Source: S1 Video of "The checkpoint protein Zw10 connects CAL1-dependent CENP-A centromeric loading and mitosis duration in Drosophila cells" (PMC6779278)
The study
The authors use cultured Drosophila S2 cells to study how the centromeric histone CENP-A (CID) is deposited at centromeres, what its chaperone CAL1 does in this, and how it relates to mitosis.

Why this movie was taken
It is the uninduced control for a CAL1 overexpression experiment. Cells express SNAP-CENP-A and mCherry-tubulin and carry copper-inducible pMT-CAL1-V5, which was not induced here. Existing SNAP-CENP-A was quenched with SNAP-Block and washed, then 0.5 µM SNAP-640 dye was left in the medium to label newly made SNAP-CENP-A. Red is probably the SNAP-640 signal and grey probably mCherry-tubulin (microtubules); the caption does not state the colours. The dye can form aggregates, so not all red need be CENP-A. Single panel, live DeltaVision imaging (60X, z stacks), one frame every 15 min, 25°C. Imaging lasted 16 h; the printed clock in this clip runs from 75 to 585 min. Scale bar 5 µm.

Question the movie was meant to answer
Does newly made SNAP-CENP-A signal appear at centromeres in a cycling uninduced cell, and if so, when relative to the cell cycle?

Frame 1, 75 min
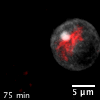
In this S2 cell, CENP-A (CID) marks each centromere by replacing histone H3 in some nucleosomes, so the kinetochore can assemble there. DNA replication shares the existing CENP-A between sister chromatids, and new CENP-A must then be loaded to restore the mark. The chaperone CAL1 binds newly made CENP-A-H4 and delivers it to centromeres; earlier work in fly cells places loading in mitosis and G1. Here CAL1-V5 is uninduced, so the cell relies on its endogenous CAL1. Because old SNAP-CENP-A was blocked, only protein made afterwards should bind SNAP-640, while mCherry-tubulin reports cell cycle stage.

The cell is probably in interphase: it is round, its tubulin is spread through the cytoplasm, and no spindle or midbody is visible. One compact tubulin-bright body, about 2 µm across, looks too large for a simple centrosome and may be an mCherry aggregate or lysosomal accumulation. The SNAP-640 signal forms a broad, branching mass beside and partly over this body, unlike the few small nuclear foci expected of clustered centromeres. It could include dye held in cytoplasmic compartments or unincorporated SNAP-CENP-A, and specks outside the cell confirm some non-centromeric dye. Without a DNA marker, the nuclear boundary is uncertain, so centromeric loading cannot be claimed yet.

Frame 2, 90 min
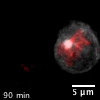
The cell remains in interphase, with tubulin still spread through its cytoplasm and no spindle or midbody. It has lost its smooth, round outline: one side is now ragged and drawn out, probably by actin-driven ruffling, which is common in these macrophage-like cells. Actin is not labelled, so this is a guess.

Inside, the SNAP-640 material has loosened from dense strands into a broader, grainier mesh, and the tubulin-bright body has shifted along with it. This reshaping within 15 minutes fits mobile cytoplasmic material, such as dye in endosomes or lysosomes, better than CENP-A held in chromatin. Much of the mass borders a rounded, tubulin-poor region that could be the nucleus, also favouring a cytoplasmic location. SNAP-640 now overlaps nearly the whole bright body, perhaps because both labels collect in one degradative compartment, though overlap in depth could look the same. No discrete centromere-like foci stand out, so there is still no evidence of CENP-A loading.

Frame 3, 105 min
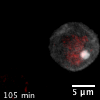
The cell is still in interphase, with no spindle or midbody, and it has pulled in its ragged side to become round again. Rounding can precede mitosis, but without spindle asters it may simply mean the ruffling has stopped.

The tubulin-bright body has travelled more than 4 µm to the opposite side of the cell. Motors could have carried it, or this loosely attached cell could have rolled; 15-minute sampling cannot separate these. SNAP-640 now covers only one side of the body, so the earlier near-complete overlap was probably partly stacking in depth, which weakens the idea of one shared compartment.

The SNAP-640 material is more evenly granular and has lost over half of its total signal in 15 minutes. Spreading within the cell would dim it without losing signal, so some dye has probably also moved out of the imaged depth as the contents turned, or left the cell. The bright body is as sharp as before, so a general loss of focus is unlikely. The material now occupies the central, tubulin-poor interior, making its cytoplasmic location less certain than I suggested. A few specks stand out slightly, but none is distinct enough to call a centromere, so CENP-A loading remains unshown.

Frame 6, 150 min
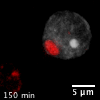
The SNAP-640 material has become one compact oval about 4 µm long, well above the size of an S2 centromere. It brightened on one side of the loose mesh by 120 min, was a dense oval by 135 min, and now sits against the cell edge. Its area has roughly halved since 105 min while its total signal rose by only about a third. Most of the oval is therefore material already present, drawn together or turned edge-on as the cell rolled, rather than new dye binding. The tubulin-bright body stayed sharp throughout, so the mesh is unlikely to have been just an out-of-focus view of the oval. A dye aggregate, either engulfed or stuck to the surface, is the most likely identity.

The oval and the tubulin-bright body are now fully apart, so my idea of one shared compartment looks wrong. The oval also lies away from the tubulin-poor region that could be the nucleus, which argues against chromatin-bound CENP-A.

The cell remains in interphase, with diffuse tubulin and no spindle. One faint speck has appeared deeper inside; it could be a centromere cluster or stray dye, and must persist to count as loading.

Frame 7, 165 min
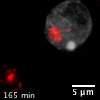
The cell stays in interphase: tubulin is still diffuse apart from a few faint fibres that may be microtubule bundles, and there is no spindle. The whole cell has shifted by about 2 µm, and its contents have also rearranged. The tubulin-bright body has gone from the interior to the cell margin, where it now bulges slightly. Rolling of a loosely attached cell, organelle transport, or both could explain this.

The SNAP-640 oval keeps its general shape but is more mottled, and a thin rim of tubulin-containing cytoplasm separates it from the cell edge. This slightly favours an engulfed aggregate over one stuck outside, although overlap in depth could mimic it.

A small SNAP-640 speck is again present, now larger and clearer. If it is the same one, it has moved about 2 µm closer to the oval. It lies outside the darkest tubulin-poor region, the possible nucleus, so cytoplasmic dye remains as likely as a centromere cluster. Persistence alone does not establish CENP-A loading.

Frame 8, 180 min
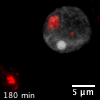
The cell stays in interphase, with no spindle, but its interior has turned. The SNAP-640 oval slid nearly 4 µm around the cell periphery and the tubulin-bright body shifted in the same direction, suggesting that the loosely attached cell rolled. They moved by unequal amounts, so tilting in depth or some independent transport probably contributed. The oval still has a thin rim of tubulin-containing cytoplasm outside it, which continues to favour an engulfed aggregate.

The tubulin-poor region now looks broader and more central, bordered on one side by a band of denser tubulin, as expected if microtubules are excluded from an interphase nucleus. The small SNAP-640 speck, about 0.8 µm across and sharper, now lies within this region near its edge. That weakens my earlier leaning towards cytoplasmic dye: a nuclear centromere cluster is now more plausible. Without a DNA or centromere marker, though, dye lying above or below the nucleus could look the same, so CENP-A loading is still unproven.

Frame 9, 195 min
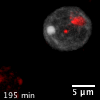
The cell is still in interphase, with diffuse tubulin, no spindle, and a short microtubule bundle near the margin. Its contents have turned again: the SNAP-640 oval travelled over 5 µm, the tubulin-bright body about 4 µm, and the small speck about 1.5 µm, all the same way round the cell centre. This shared direction strengthens the rolling explanation, and unequal angles could come from tilt in depth or independent movement.

The speck, if the same one, is now brighter and rounder, still under 1 µm, and sits near the centre of the tubulin-poor region, the possible nucleus. Clustered centromeres gaining new SNAP-CENP-A could do this, but part of the oval also brightened, so focus may explain the gain. The oval is smaller and has a grainy fringe, probably a different face of the aggregate or some dispersal.

If the speck is centromeric, its signal is appearing before any mitosis seen in this movie; whether the cell is in G1 or later is unknown.

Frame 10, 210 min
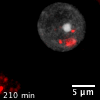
The cell is still in interphase, rounder than before, with diffuse tubulin and no spindle; the marginal microtubule bundle is now barely visible. Its contents have rearranged again. Relative to the cell, the SNAP-640 mass and the tubulin-bright body each moved nearly 5 µm, but in different directions, and the body went from margin to near centre. Simple in-plane turning cannot do this; tumbling in depth, organelle transport or both are needed.

Two compact SNAP-640 specks, each under about 1 µm, now lie some 3.5 µm apart where one stood out before. One is beside the mass and one beside the bright body, both outside the darkest tubulin-poor area. Either could be the earlier speck. They may be pieces shed from the mass, which has shrunk, or centromere clusters brought into view. Their positions weaken the nuclear reading of the last two notes. Similar-sized clumps in the tubulin-negative material nearby show that size alone does not identify centromeres, so CENP-A loading remains unproven.

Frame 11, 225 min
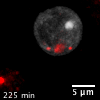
The cell is still in interphase, with diffuse tubulin and no spindle, and both compact SNAP-640 specks have persisted, so they are real structures rather than flicker. If the nearest matches are right, one speck moved about 2 µm with the larger SNAP-640 mass and stayed just over 2 µm from it, consistent with both being carried as the cell rolled. The other moved nearly 3 µm, leaving the tubulin-bright body about 5 µm behind, so their earlier closeness was probably incidental.

The specks now flank the mass, almost 5 µm apart, each less than 1 µm from the cell edge. Overlap in depth cannot make a central object look this peripheral. One lies in the tubulin-containing rim outside the broad tubulin-poor region, the possible nucleus, so cytoplasmic or endocytosed dye is now the better guess for that one at least. The nucleus could still lie off-centre, so centromere clusters are not excluded, but CENP-A loading remains unproven.

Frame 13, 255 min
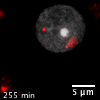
The cell is still in interphase, with diffuse tubulin and no spindle; a short microtubule bundle lay along its margin at 240 min and was gone by 255. Up to 240 min, the SNAP-640 mass and both specks swept the same way around the cell, keeping their order, as rolling predicts, although the tubulin-bright body lagged and shifted slightly the other way.

The next 15 minutes differ. The mass and its neighbouring speck, now about 1.5 µm apart, barely moved, while the other speck, if it is the same one, went from beside the bright body to the opposite side, about 6 µm. Whole-cell rolling cannot explain that alone. Motor-driven vesicle transport easily could, though a different particle entering focus might look the same.

The specks now lie about 6 µm apart, roughly a whole S2 nucleus's width, and both sit outside the darkest tubulin-poor area. Endocytosed or aggregated dye is therefore more likely than two centromere clusters in one nucleus, and CENP-A loading remains unshown.

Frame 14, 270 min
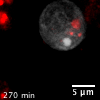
The cell is still in interphase, with diffuse tubulin and no spindle, and its contents have again been reshuffled. Relative to the cell, the SNAP-640 mass moved about 3.5 µm one way and the tubulin-bright body nearly 3 µm almost the opposite way. Tumbling could do this if they lie at different depths, so could independent transport.

Two specks now sit under 2 µm apart, between the mass and the body, where the previous pair were 6 µm apart. If they are the same pair, one crossed more than half the cell. That closeness weakens my argument that they are too far apart to share a nucleus, since tilting can foreshorten spacing. However, both lie in denser tubulin beside the broad tubulin-poor region, the possible nucleus, which still favours cytoplasmic dye.

Much brighter SNAP-640 clumps without visible tubulin have appeared outside the cell; they may be dye aggregates or parts of tubulin-dim neighbours. CENP-A loading remains unshown.

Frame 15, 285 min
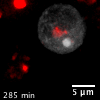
The cell is still in interphase, with diffuse tubulin and no spindle, while its SNAP-640 material has moved inward as a group. Relative to the cell, the large mass travelled about 4 µm from near the margin to near the centre, and two specks, if they are the same pair, moved over 3 µm in broadly the same direction, keeping about 2 µm apart. The tubulin-bright body shifted less than 1 µm, so in-plane rolling cannot explain this. Tumbling with the body near the rotation axis could, as could transport of the SNAP-640 material alone.

The specks now touch or overlap the mass, probably because of stacking in depth, though they may be joining it or belong to one cluster of dye-filled compartments. The group borders the tubulin-poor region, the possible nucleus, so a central position alone does not make it nuclear. Shared movement with an object far larger than a centromere favours dye aggregates, and CENP-A loading remains unshown.

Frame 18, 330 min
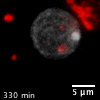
The cell is still in interphase: its tubulin stays diffuse and mottled, and no spindle or midbody forms. Its SNAP-640 group keeps coming apart and together. At 300 min one compact speck lay nearly 4 µm from the larger mass, so their contact at 285 min was not a lasting union. At 315 min a compact lobe again touched the mass, and at 330 min a speck once more lay apart from it. Repeated contact and separation is what stacking in depth would give as the cell turns, although short-lived docking of vesicles could look the same. From 300 to 315 min the mass slid about 2 µm toward the margin while the tubulin-bright body barely moved. In the last 15 minutes both swept the same way around the cell, by about 2.5 and 3.5 µm, which again fits rolling.

A speck under 1 µm sits in a tubulin-poor patch at 300 and 330 min, but at 315 min it could be either the lobe on the mass or a fainter speck nearer the bright body. With no continuous track, it cannot be called a centromere cluster, and CENP-A loading remains unproven.

A large SNAP-640-positive, tubulin-negative mass now lies just outside the cell. The new haze in the adjacent cytoplasm is probably its out-of-focus light, not dye uptake.

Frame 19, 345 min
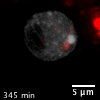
The cell is still in interphase, with no spindle or midbody, and its interior is now clearly polarised. A tubulin-poor region about 4 by 6 µm lies off-centre, enclosed by a thin tubulin rim. Its size and tubulin exclusion make it the best nuclear candidate so far, though a large vacuole could look similar.

The larger SNAP-640 mass sits on the opposite side, having moved about 2 µm relative to the cell until it touches or overlaps the tubulin-bright body, which kept its place. Cytoplasmic dye therefore remains the best reading for the mass.

The clear speck seen at 330 min has either faded nearly in place or moved over 3 µm to the margin beside the bright body. A faint sliver lies over the candidate nucleus's inner edge, where a peripheral centromere cluster could sit. However, it has stayed in almost the same place since about 240 min while the cell and its other contents turned repeatedly. It is therefore more likely dye on the substrate, and CENP-A loading is still unproven.

The cytoplasmic haze vanished as the outside material moved away, supporting out-of-focus light rather than uptake.

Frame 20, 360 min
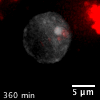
The cell stays in interphase, with diffuse tubulin and no spindle or midbody, while its contents turn again. Relative to the cell, the tubulin-bright body and the SNAP-640 mass each moved about 3 µm. They stayed less than 2 µm apart but swapped depth from the margin: the body is now inward, the mass outward. Tumbling of the cell could swing the pair round this way, as could the two travelling together.

The mass is smaller and patchy, with a separate speck nearby. That speck may have broken off or be the one previously beside the body.

The tubulin-poor region has become broader and less sharply dark, as an off-centre nucleus might when tilted under cytoplasm. The faint sliver now lies within it, but has barely moved while everything else turned, and its small shift matches that of a speck outside the cell. This adds to the case for dye on the substrate, and CENP-A loading remains unshown.

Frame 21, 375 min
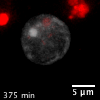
The cell is still in interphase, with diffuse tubulin and no spindle or midbody, and its contents have made one of their largest turns so far. Relative to the cell, the tubulin-bright body travelled about 5 µm and the SNAP-640 mass nearly as far, both the same way around the centre. The tubulin-poor region, the possible nucleus, also seems to have shifted that way, which favours rolling of the whole cell. The body swept a wider angle, so the pair has separated to almost 4 µm; tilt in depth or independent transport could explain this, and argues against a fixed link between them.

The mass is now a single hazy patch. The speck previously beside it may be the fainter one now near the body, or may have left focus.

The sliver has hardly moved during this large turn and again shifted like specks outside the cell, strengthening its reading as dye on the substrate. CENP-A loading remains unshown.

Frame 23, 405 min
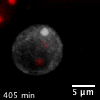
The cell is still in interphase, with diffuse tubulin and no spindle, but its interior has roughly swapped sides. At 390 and 405 min the tubulin-bright body and the tubulin-poor region, the possible nucleus, sit opposite each other, yet both crossed the cell in between, the body by about 7 µm. Two structures turning together fit whole-cell rolling better than separate transport.

The SNAP-640 signal overlapped the body at 390 min, but if the mass is the same object, it now lies more than 6 µm away, so that contact was probably stacking in depth. The mass, about 2 µm across, now appears inside the tubulin-poor region with a small speck nearby. It could be nuclear, but its earlier peripheral positions favour dye above or below the nucleus.

The cell has also shifted nearly 3 µm, while the sliver stayed almost fixed beside outside specks. This strongly supports substrate dye, although it now looks longer. CENP-A loading remains unshown.

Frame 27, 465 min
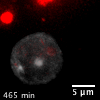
The cell may be starting to reorganise its microtubules for division. A bright tubulin focus with short splayed fibres has appeared near the margin, absent at 450 min and stronger than the earlier transient bundles. It could be a centrosome maturing into an aster as the cell nears mitosis, but with one focus in one frame and no spindle, a marginal bundle rolling into view remains possible.

Up to 435 min the tubulin-bright body and the SNAP-640 mass swept the same way around the cell, as rolling predicts. Then the mass nearly stopped while the body moved about 5 µm inward, so tumbling in depth or separate transport is needed.

The mass left the tubulin-poor region by 420 min for denser tubulin at the periphery, so its apparent nuclear position was probably stacking. That region, the possible nucleus, is now poorly defined, perhaps through tilt. The sliver stays with the substrate. A SNAP-640 speck lies about 1 µm from the new focus, but is not demonstrably centromeric; CENP-A loading remains unshown.

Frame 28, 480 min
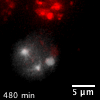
The cell is now probably entering mitosis, in prophase or prometaphase. Two tubulin foci with radiating halos lie about 4.5 µm apart, as expected of separated centrosomes that have matured and nucleate more microtubules. This supports the aster reading of the single focus at 465 min over a marginal bundle; its partner was probably out of focus then. No clear fibres join the two, so a bipolar spindle is not yet shown, and nuclear envelope breakdown cannot be judged.

The older tubulin-bright body remains a separate, sharp-edged sphere without fibres, now near the margin, so it is not a spindle pole. The cell outline has become hazy and its peripheral tubulin dimmer. A general loss of focus is unlikely, because the bright body's edge is as sharp as 15 minutes earlier and the substrate sliver is as clear. Mitotic rounding and recruitment of tubulin into the asters are better explanations.

The SNAP-640 mass lies at the cell edge beside the body, away from the asters. Faint specks between the asters barely exceed background, so CENP-A loading remains unshown as mitosis begins.

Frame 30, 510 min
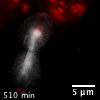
The cell has carried its chromosomes through mitosis and is now dividing. By 495 min the two asters had become a bipolar spindle about 9 µm long, confirming that they were centrosomes. Its stage, metaphase or early anaphase, is uncertain without a DNA marker. By 510 min the cell is a dumbbell, with microtubule bundles running through a narrow waist. This fits late anaphase or telophase, with an actomyosin ring (unlabelled) probably squeezing the central spindle.

A small SNAP-640 patch now lies at each far end of the dumbbell, beyond the microtubule bundle. These are the first candidates for segregated centromeres, which lead the chromosomes toward the poles in anaphase; the CAL1-induced companion movie has centromere groups in the same places at this stage. The patch near the outside dye is fainter and less certain. At 495 min only weak grains crossed the spindle, without a distinct set of foci. In other S2 experiments new CID was already detectable in metaphase (PMC3093364), so earlier loading below detection remains possible here.

The tubulin-bright body and the larger SNAP-640 mass moved into the same half, still close together, and no equivalent appears in the other. That unequal inheritance fits cytoplasmic cargo. The sliver stayed in place while the cell reshaped around it, which firmly supports substrate dye.

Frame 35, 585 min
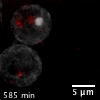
The two daughter cells enter G1 and both now carry convincing SNAP-CENP-A signal. At 525 min each holds a group of small foci near the pole far from the midbody, where chromosomes arrive centromere-first. By 540 to 555 min the group in the daughter without the bright body has opened into four or five separate dots, close to the 3 to 6 centromere clusters reported for interphase S2 nuclei (PMC3093364). That group's total signal roughly doubles between 540 and 555 min, tightens by 570 min, and is level or slightly lower at 585 min, while the sliver on the substrate stays steady. Continued loading by CAL1 in early G1 could cause the gain, as other S2 work found a slow rise in G1 after a mitotic peak (PMC5987708). Foci coming into view could add to it, and CAL1 is not imaged.

Matched groups in both cells, inside or bordering the tubulin-poor nuclear region, are what clustered centromeres predict. The other daughter's group is harder to measure, first because of outside dye and then because of the old hazy mass, which stays with the tubulin-bright body in that cell alone and remains best read as a dye aggregate.

Detectable signal therefore emerges in late mitosis and strengthens in early G1; whether loading began earlier, below detection, is unknown. The midbody microtubules shorten, thin and are gone by 585 min, although complete abscission is not shown.

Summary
Centromeres keep their identity through CENP-A nucleosomes. Replication shares these between sister chromatids, so the chaperone CAL1 must load new CENP-A each cycle; here the cell relies on endogenous CAL1. From 75 to 450 min this S2 cell stayed in interphase, with diffuse tubulin and no spindle. Its contents repeatedly turned, probably because the loosely attached cell rolled. The SNAP-640 mass was too large and mobile to be read as centromeres and is most likely dye aggregate. The compact specks were also poor candidates: at 195 to 255 min single specks carried about as much signal as a whole group of daughter foci did later, yet they faded before division, unlike stably held CENP-A.

An aster appeared at 465 min and two by 480 min, as centrosomes nucleated more microtubules. They formed a bipolar spindle by 495 min, and the cell was dividing by 510 min, with a small SNAP-640 patch at each far end. From 525 min, matched groups of small foci were clear in both daughters, first near the poles far from the midbody. In the daughter where it can be measured best, the group's signal roughly doubled between 540 and 555 min, tightened by 570 min and did not rise further by 585 min, when the midbody microtubules had gone. CAL1-dependent loading is the probable cause, but CAL1 itself was not imaged.

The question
Yes, with limits. New SNAP-CENP-A signal does appear at probable centromeres in this uninduced cycling cell: it emerges in late mitosis, with likely patches at 510 min and clear foci from 525 min, and strengthens in early G1. The matched groups in both daughters, with four or five dots visible in one at 540 to 555 min, are the best evidence; S2 interphase nuclei are reported to have 3 to 6 centromere foci (PMC3093364). No convincing centromeric signal was seen in interphase before division, although specks at 180 and 195 min were ambiguous. In the CAL1-induced companion movie, by contrast, a group of small foci is visible in the nuclear region well before the spindle forms, so the assay can show interphase foci. That is one cell per condition. Other S2 work reports new CENP-A from metaphase (PMC3093364), and a mitotic peak followed by a slow rise in G1 (PMC5987708). Without a centromere or DNA marker, and with dye aggregates and 15-minute sampling, the onset cannot be fixed here and weak earlier loading cannot be excluded.

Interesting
1. Centromere groups stayed together after division. They began near the old spindle poles, opened into separate dots at 540 to 555 min, then tightened. This could be a Rabl-like arrangement left by anaphase that loosens as nuclei re-form and then clusters. Moderately sure of the grouping, less of the tightening. Test: image a DNA marker and CENP-C with finer z and time sampling.

2. The tubulin-bright body persisted through mitosis without acting as a spindle pole, and only one daughter inherited it, along with the SNAP-640 mass. It may be a stable mCherry-tubulin aggregate or lysosome. Sure of the unequal inheritance, unsure of its identity or whether it is biased. Test: lysosome and ubiquitin markers, scoring many divisions.

3. The SNAP-640 mass lost about nine tenths of its signal between 150 and 360 min, then stayed low but present in one daughter to the end. The faint substrate sliver did not fade alongside it, and the bright body stayed sharp, so bleaching or focus alone is unlikely. The cell may be degrading, dispersing or expelling engulfed dye; moderate confidence in the loss, low in its cause. Test: add dye to cells lacking SNAP, block lysosomal acidification, and vary light exposure.

